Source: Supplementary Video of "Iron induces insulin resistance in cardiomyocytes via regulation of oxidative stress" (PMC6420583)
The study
The authors treat H9c2 cells (a cardiomyoblast line derived from rat ventricle) and primary rat cardiomyocytes with iron, and examine reactive oxygen species (ROS), autophagy and the response to insulin.

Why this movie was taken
It is the live-cell, time-resolved part of the ROS measurements in H9c2 cells given iron (FeSO4, 100 µM). Red is CellROX Deep Red, a dye that is non-fluorescent when reduced and fluoresces strongly when oxidised, so it reports ROS. Laser scanning confocal microscope (Nikon A1R). Top: the cells, with a clock in hours (0.0 to 3.6). Bottom: a plot of red intensity (labelled Cy5) against time in h:min, with two purple vertical markers, one labelled "ND Experiment Resumed". The moment of iron addition is not labelled. The methods give one image every 2 min, but 44 frames over 3.6 h suggest about 5 min per frame. Scale bar 20 µm.

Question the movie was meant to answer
Does the ROS signal in these cells change over the hours of iron treatment and, if so, how and when?

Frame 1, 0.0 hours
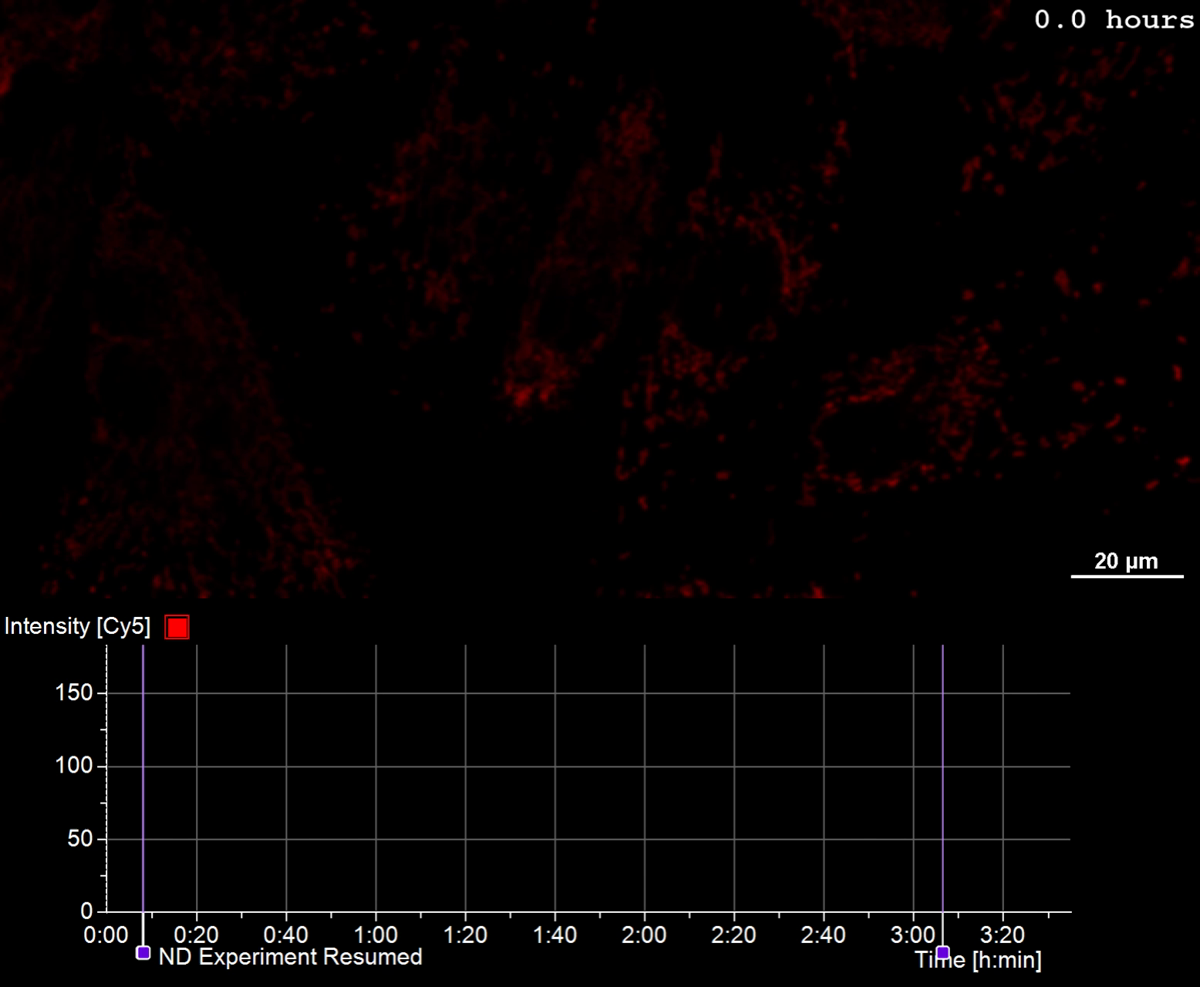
These H9c2 cardiomyoblasts are at a low level of dye oxidation: CellROX Deep Red is faint and lies in cytoplasmic threads and dots around dark nuclei. The labelled organelles also reach far out: they fill the broad base of the large spread cell, about 50 µm wide, and string along thin processes of the central cell's neighbour and the lower right cell. That pattern suggests mitochondria in well-spread cells, perhaps with some lysosomes, but no organelle marker confirms it. The cells differ, some carrying a fine, dim network and others brighter, separate granules or a dense cluster beside the nucleus, so their starting oxidant load or dye uptake is probably uneven.

In such cells, respiring mitochondria normally leak some superoxide, which dismutases convert to hydrogen peroxide and catalase and peroxidases then remove. Ferritin keeps most iron stored in a safe form. Added ferrous iron can enter through metal transporters and enlarge the labile pool, where Fenton chemistry turns peroxide into hydroxyl radicals; lysosomes and mitochondria, which both handle iron, are likely sites. The experiment asks whether 100 µM FeSO4 outpaces these defences, and how quickly.

Because oxidised CellROX tends to persist, its brightness reflects accumulated oxidation plus dye loading, more than the momentary ROS level. This frame serves as the reference. Whether iron is already present is unknown; the "Resumed" marker near 8 min may follow a pause to add it, but that is a guess.

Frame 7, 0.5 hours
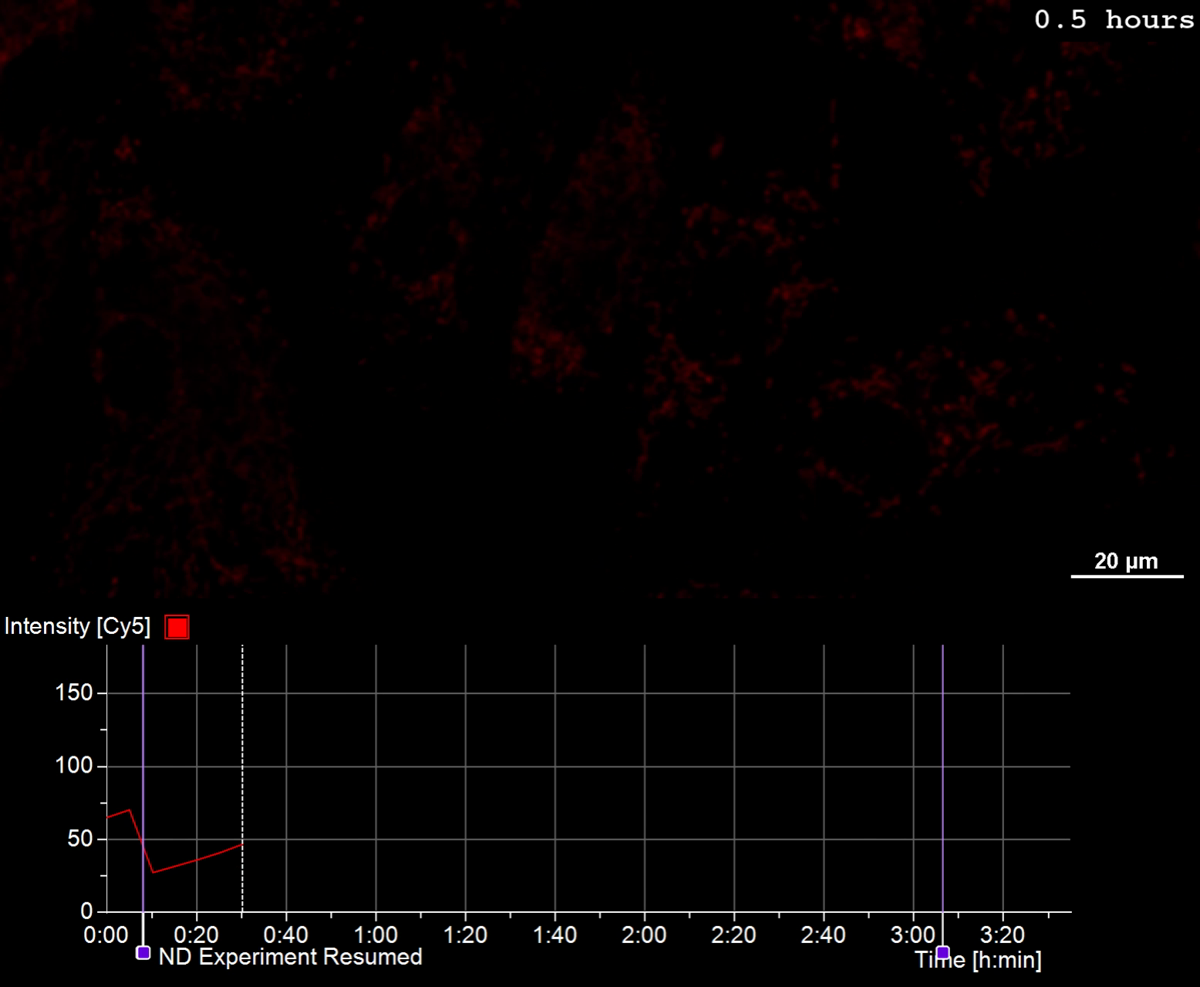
The cells are again accumulating oxidised CellROX after an abrupt setback, but they have not yet regained their starting level. Mean intensity falls from about 70 to 27 between 5 and 10 min, across the "Resumed" marker, then climbs steadily to about 46 by 30 min. A true fall in ROS is an unlikely cause of the drop: every cell dims together while the perinuclear threads and dots stay in place, and oxidised dye should not vanish that fast. An intervention during the pause, such as adding iron solution with some dye washout or quenching, or a focus or detector change, fits better.

The slow recovery occurs in the same cytoplasmic organelles, with nuclei still dark, so oxidation is probably building where it began. Iron-driven peroxide chemistry could produce this, but so could continuing dye uptake or basal oxidation. The rise, about 1 unit per minute, roughly matches the brief climb before the pause, so it does not yet show an iron-specific acceleration.

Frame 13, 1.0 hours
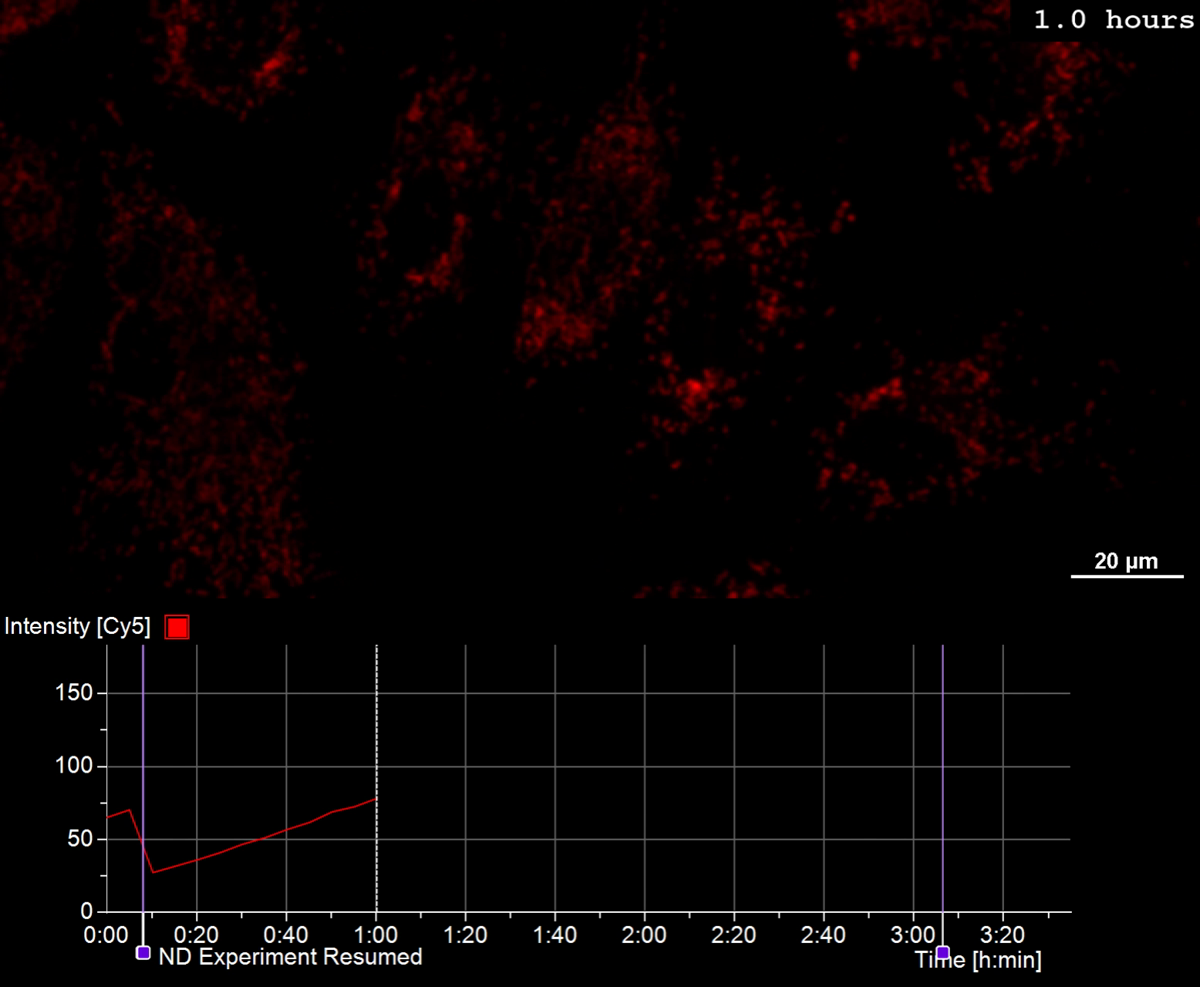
The cells keep oxidising CellROX at a nearly constant pace, and their mean signal rises from about 46 to 77, passing the pre-pause peak of 70 shortly before the hour. If oxidised dye is retained, a straight climb of about 1 unit per minute points to a steady oxidant flux: an escalating chain reaction should bend the curve upward, while defences catching up or dye running out should flatten it. In other H9c2 cells given the same iron dose, CellROX rose above untreated cells by 55 min (PMC9818517). Iron-driven Fenton chemistry could do the same here, but so could continued dye loading or laser-induced oxidation, and this movie has no untreated cells.

All the cells in full view brighten, though unevenly, most strongly in a compact cluster beside one central nucleus, and nuclei stay largely dark. In several cells the fine threads give way to more separate dots. Mitochondria may be fragmenting under oxidative stress, or lysosomes may be contributing more signal; a small focus shift could also alter this texture.

The cells also empty their outer regions. The labelled base of the large spread cell narrows from about 43 to 30 µm, and the dots far out beside the lower right cell and below the central cell's neighbour thin out. Either the cell margins are retracting or organelles are moving toward the nucleus; without a membrane marker the two cannot be separated.

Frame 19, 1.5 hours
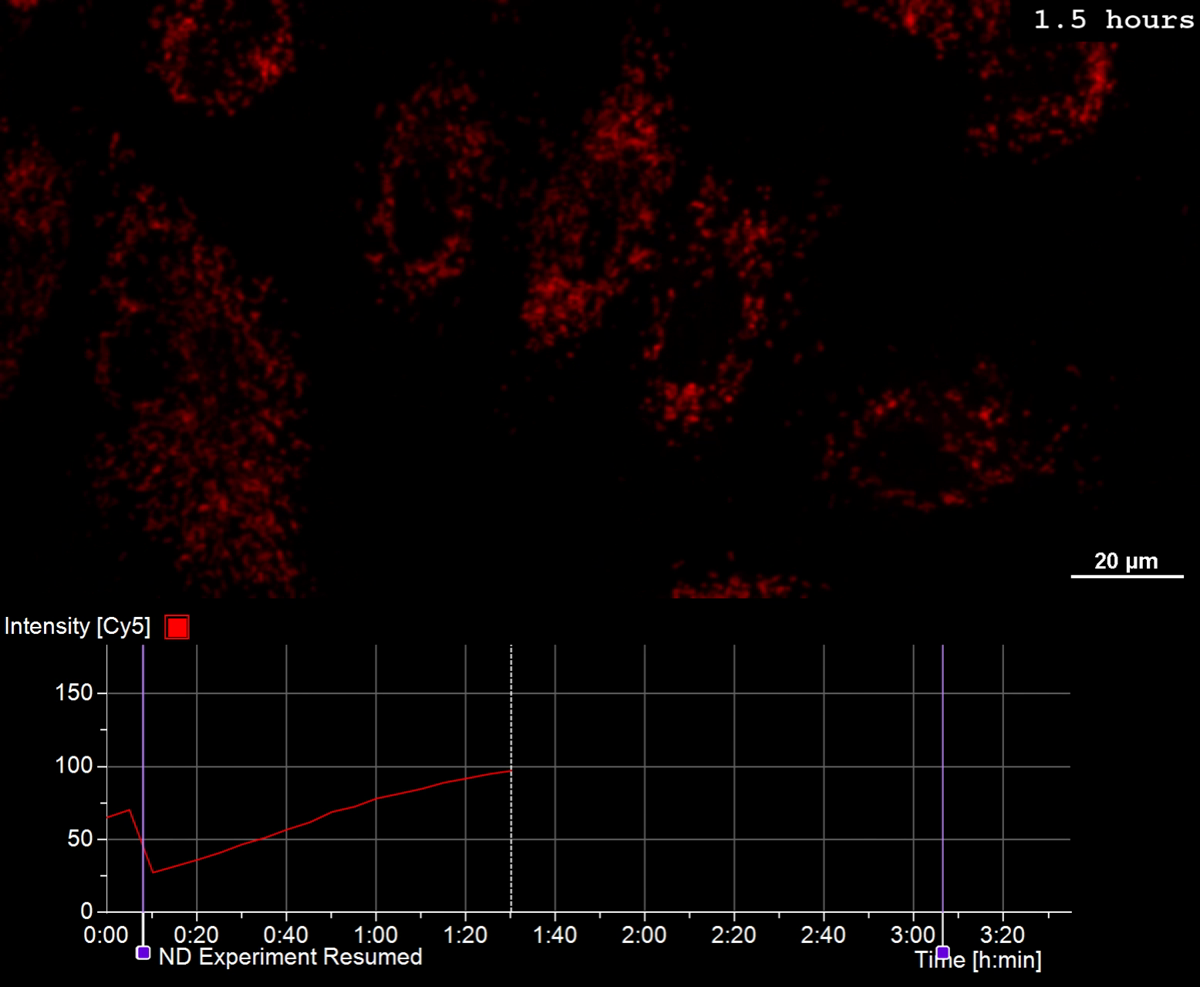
The cell population is still accumulating oxidised CellROX, but more slowly: mean signal rises from about 77 to 97, roughly 0.7 unit per minute against 1 before, and nearer 0.5 in the last ten minutes. The slowing belongs to particular cells. The large spread cell gains as much signal as in the previous half hour and the elongated central cell nearly as much, while the cell with the large oval nucleus stops gaining and the central cell's neighbour gains less than half of what it did. The cells are therefore beginning to diverge.

In the cells that stall, oxidant production may be easing as ferritin sequesters labile iron and peroxidases remove peroxide, but depletion of reduced dye, or loss and bleaching of the oxidised form, would look the same. A shortage of dye in the medium or a detector change should have slowed all cells alike, so differences in iron handling, antioxidant capacity or dye content are more likely. Nothing yet suggests runaway oxidation.

The large spread cell's labelled base narrows further, from about 30 to 23 µm, and in several cells the labelled organelles form more complete rings around dark nuclei. Cell margins may be retracting, or mitochondria and lysosomes gathering toward the nucleus as stressed cells often do; a gradual focus shift could also reveal such rings.

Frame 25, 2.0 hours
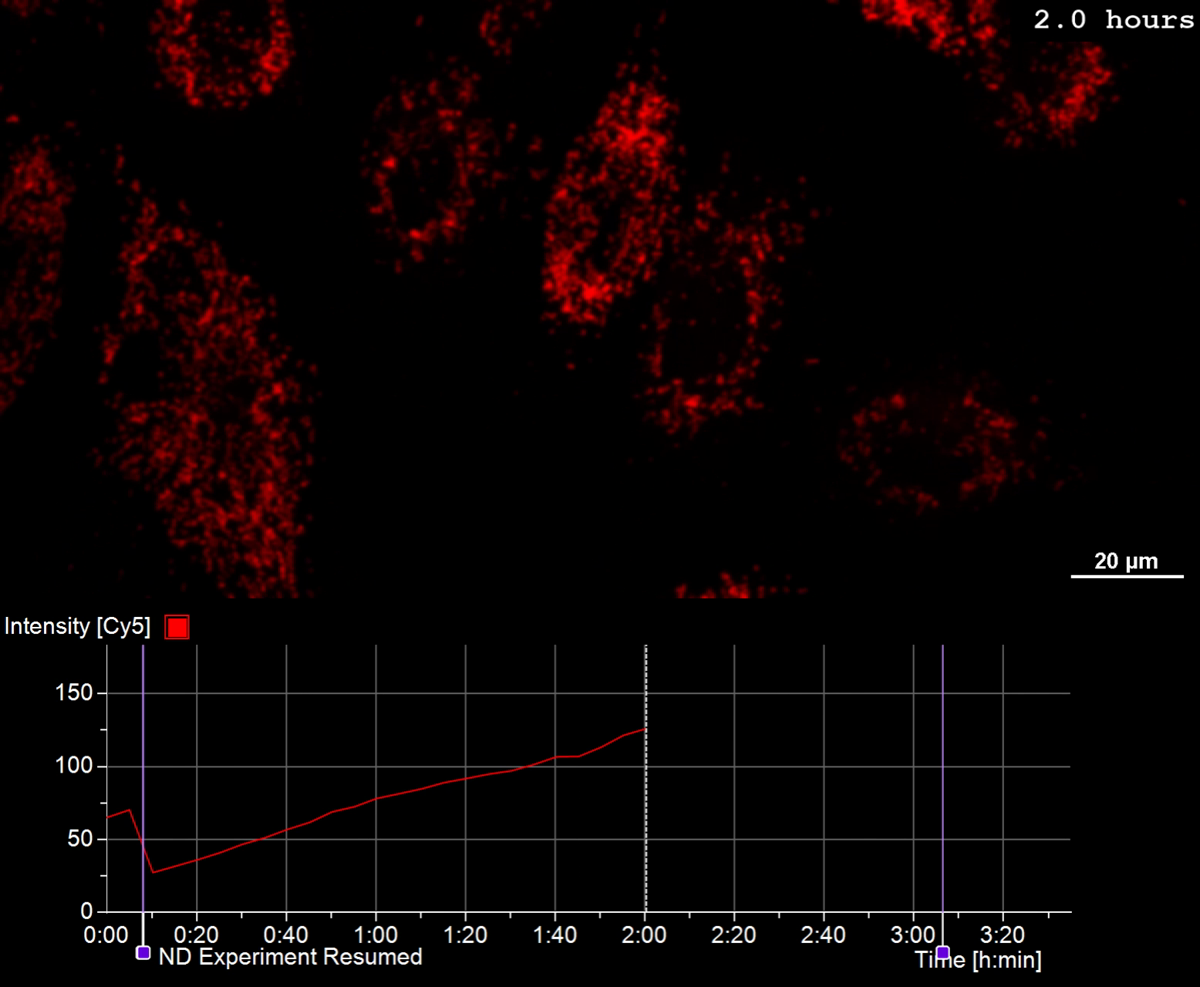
The cells are oxidising CellROX faster again, though movement exaggerates the change. Mean signal stalls near 107 between 1:40 and 1:45, then climbs to about 125 by 2:00, roughly 1.2 units per minute. The plotted mean follows the whole field, and a bright cell at the upper right edge slips back at 1:45 and then pushes farther into view, sharpening both the stall and the rebound. Cells lying wholly inside the field slow only briefly, but over the half hour they still gain more than before.

That gain is concentrated in two cells. The elongated central cell brightens most, by more than half, and its labelled organelles draw into a tighter, sharply bounded ring around a now distinct dark nucleus; the large spread cell gains almost half again. Oxidant production may be rising there as iron loads the organelles or peroxide defences weaken, and exhaustion of reduced dye explains these two cells poorly. Meanwhile the lower right cell dims by about a tenth, and the central cell's neighbour loses its dense perinuclear cluster while its total signal holds roughly steady, so its labelled organelles have probably dispersed.

Detector drift would not produce such opposite changes. The cells may differ in iron uptake or antioxidant capacity, or some may be thickening while others leave the optical section.

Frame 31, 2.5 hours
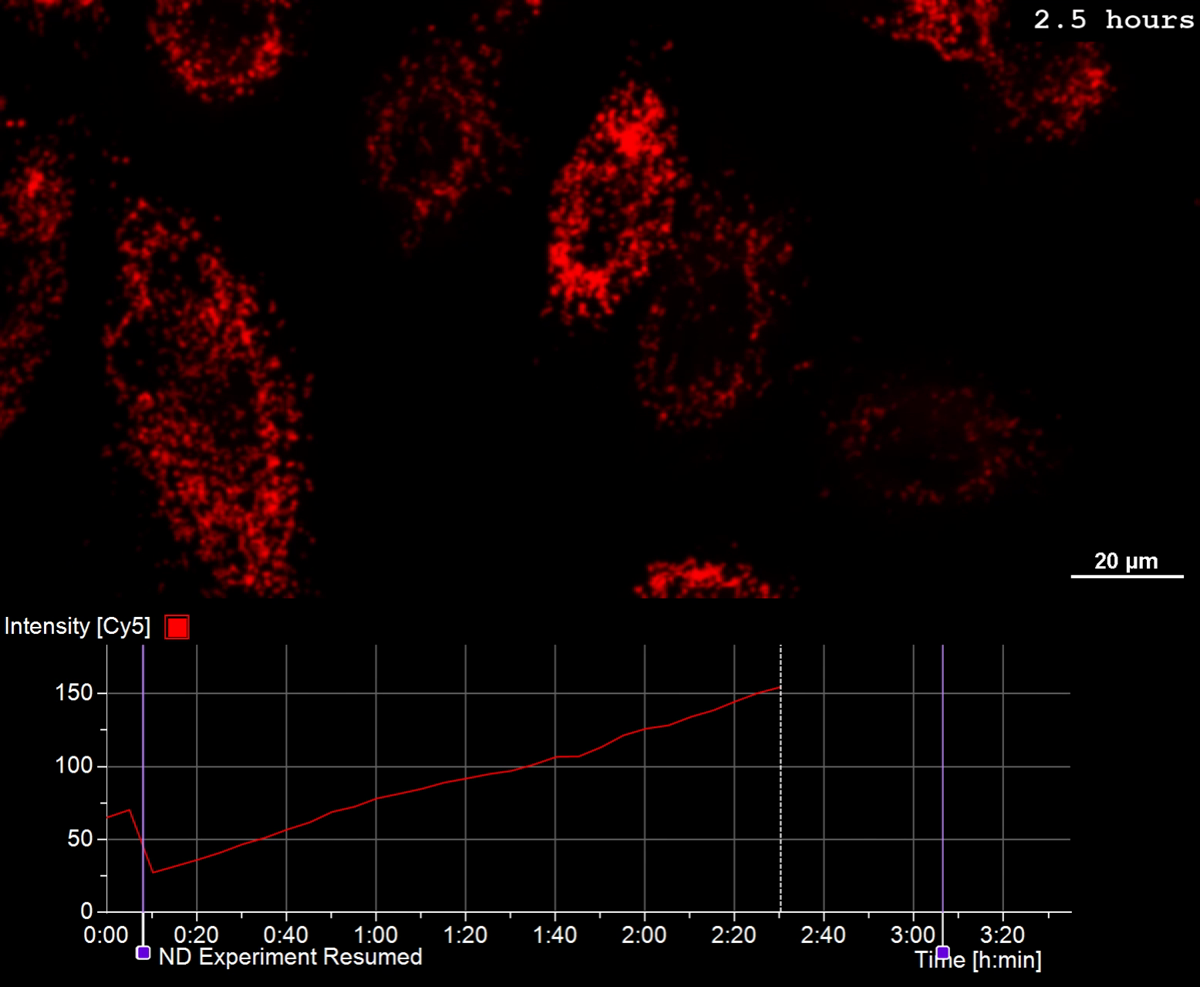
The cells are diverging further: a few accumulate oxidised CellROX while others hold level or lose signal, so the rising mean no longer describes a typical cell. Mean intensity climbs from about 125 to 154, roughly 1 unit per minute, so the burst before 2:00 did not grow into sustained acceleration.

The elongated central cell gains about a third more signal, most at the organelle clusters near both ends of its nucleus, while its labelled area shrinks only about 2%. That weakens shrinkage as the main cause and favours more oxidised dye per organelle, though thickening in depth remains possible. The large spread cell also brightens by about 40%, its organelles now coarser dots, as expected if mitochondria fragment or lysosomes swell.

The upper middle cell and the central cell's neighbour stay nearly level. The lower right cell loses only a little total signal, but its sharp dots weaken while a faint haze grows beside its nucleus. Its dye may be leaving depolarising mitochondria for the cytosol, or the cell may be slipping out of focus.

Another cell extends into view at the lower edge and brightens. Because the plot follows the whole field, this arrival supplies roughly a sixth of the rise.

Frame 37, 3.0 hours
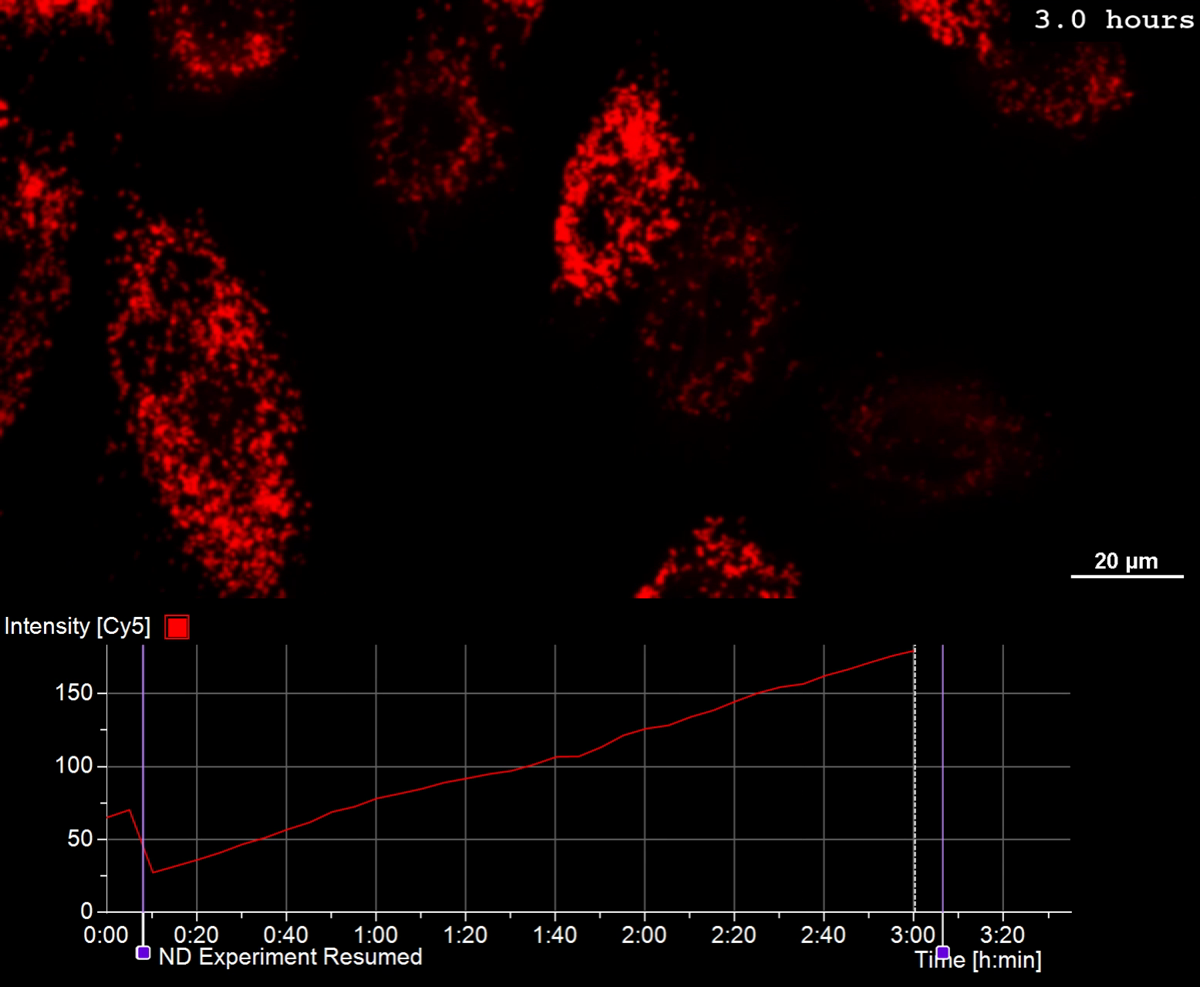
The cells keep accumulating oxidised CellROX without reaching a plateau: the mean rises from about 154 to 179, roughly 0.8 unit per minute, after a brief slowing near 2:35. The trace is now more than six times its low at 10 min, yet its near-straight climb still favours steady net oxidation over a runaway reaction. The large spread cell supplies about half of this interval's gain. A further, smaller part comes from a bright cell moving in at the upper left corner.

The strongly oxidised cells go on drawing in. The large spread cell pulls its upper end in by about 4 µm as its organelles become brighter and coarser, and the central cell pulls in its lower tip by about 3 µm. Oxidative stress can disturb actin and adhesion and cause retraction, but ordinary migration could do the same. Their labelled areas shrink only 2 to 5% while their total signal rises by roughly a fifth, so closer packing in the plane explains little of the brightening; thickening in depth is not excluded. The lower-edge cell pushes farther into view, so it is still motile.

The lower right cell keeps nearly the same total signal, but its sharp dots fade by about a third and haze spreads across its cytoplasm and faintly over its nucleus. Dye may be leaking from depolarising mitochondria. Defocus would also blur the dots, although some sharp ones remain within the haze.

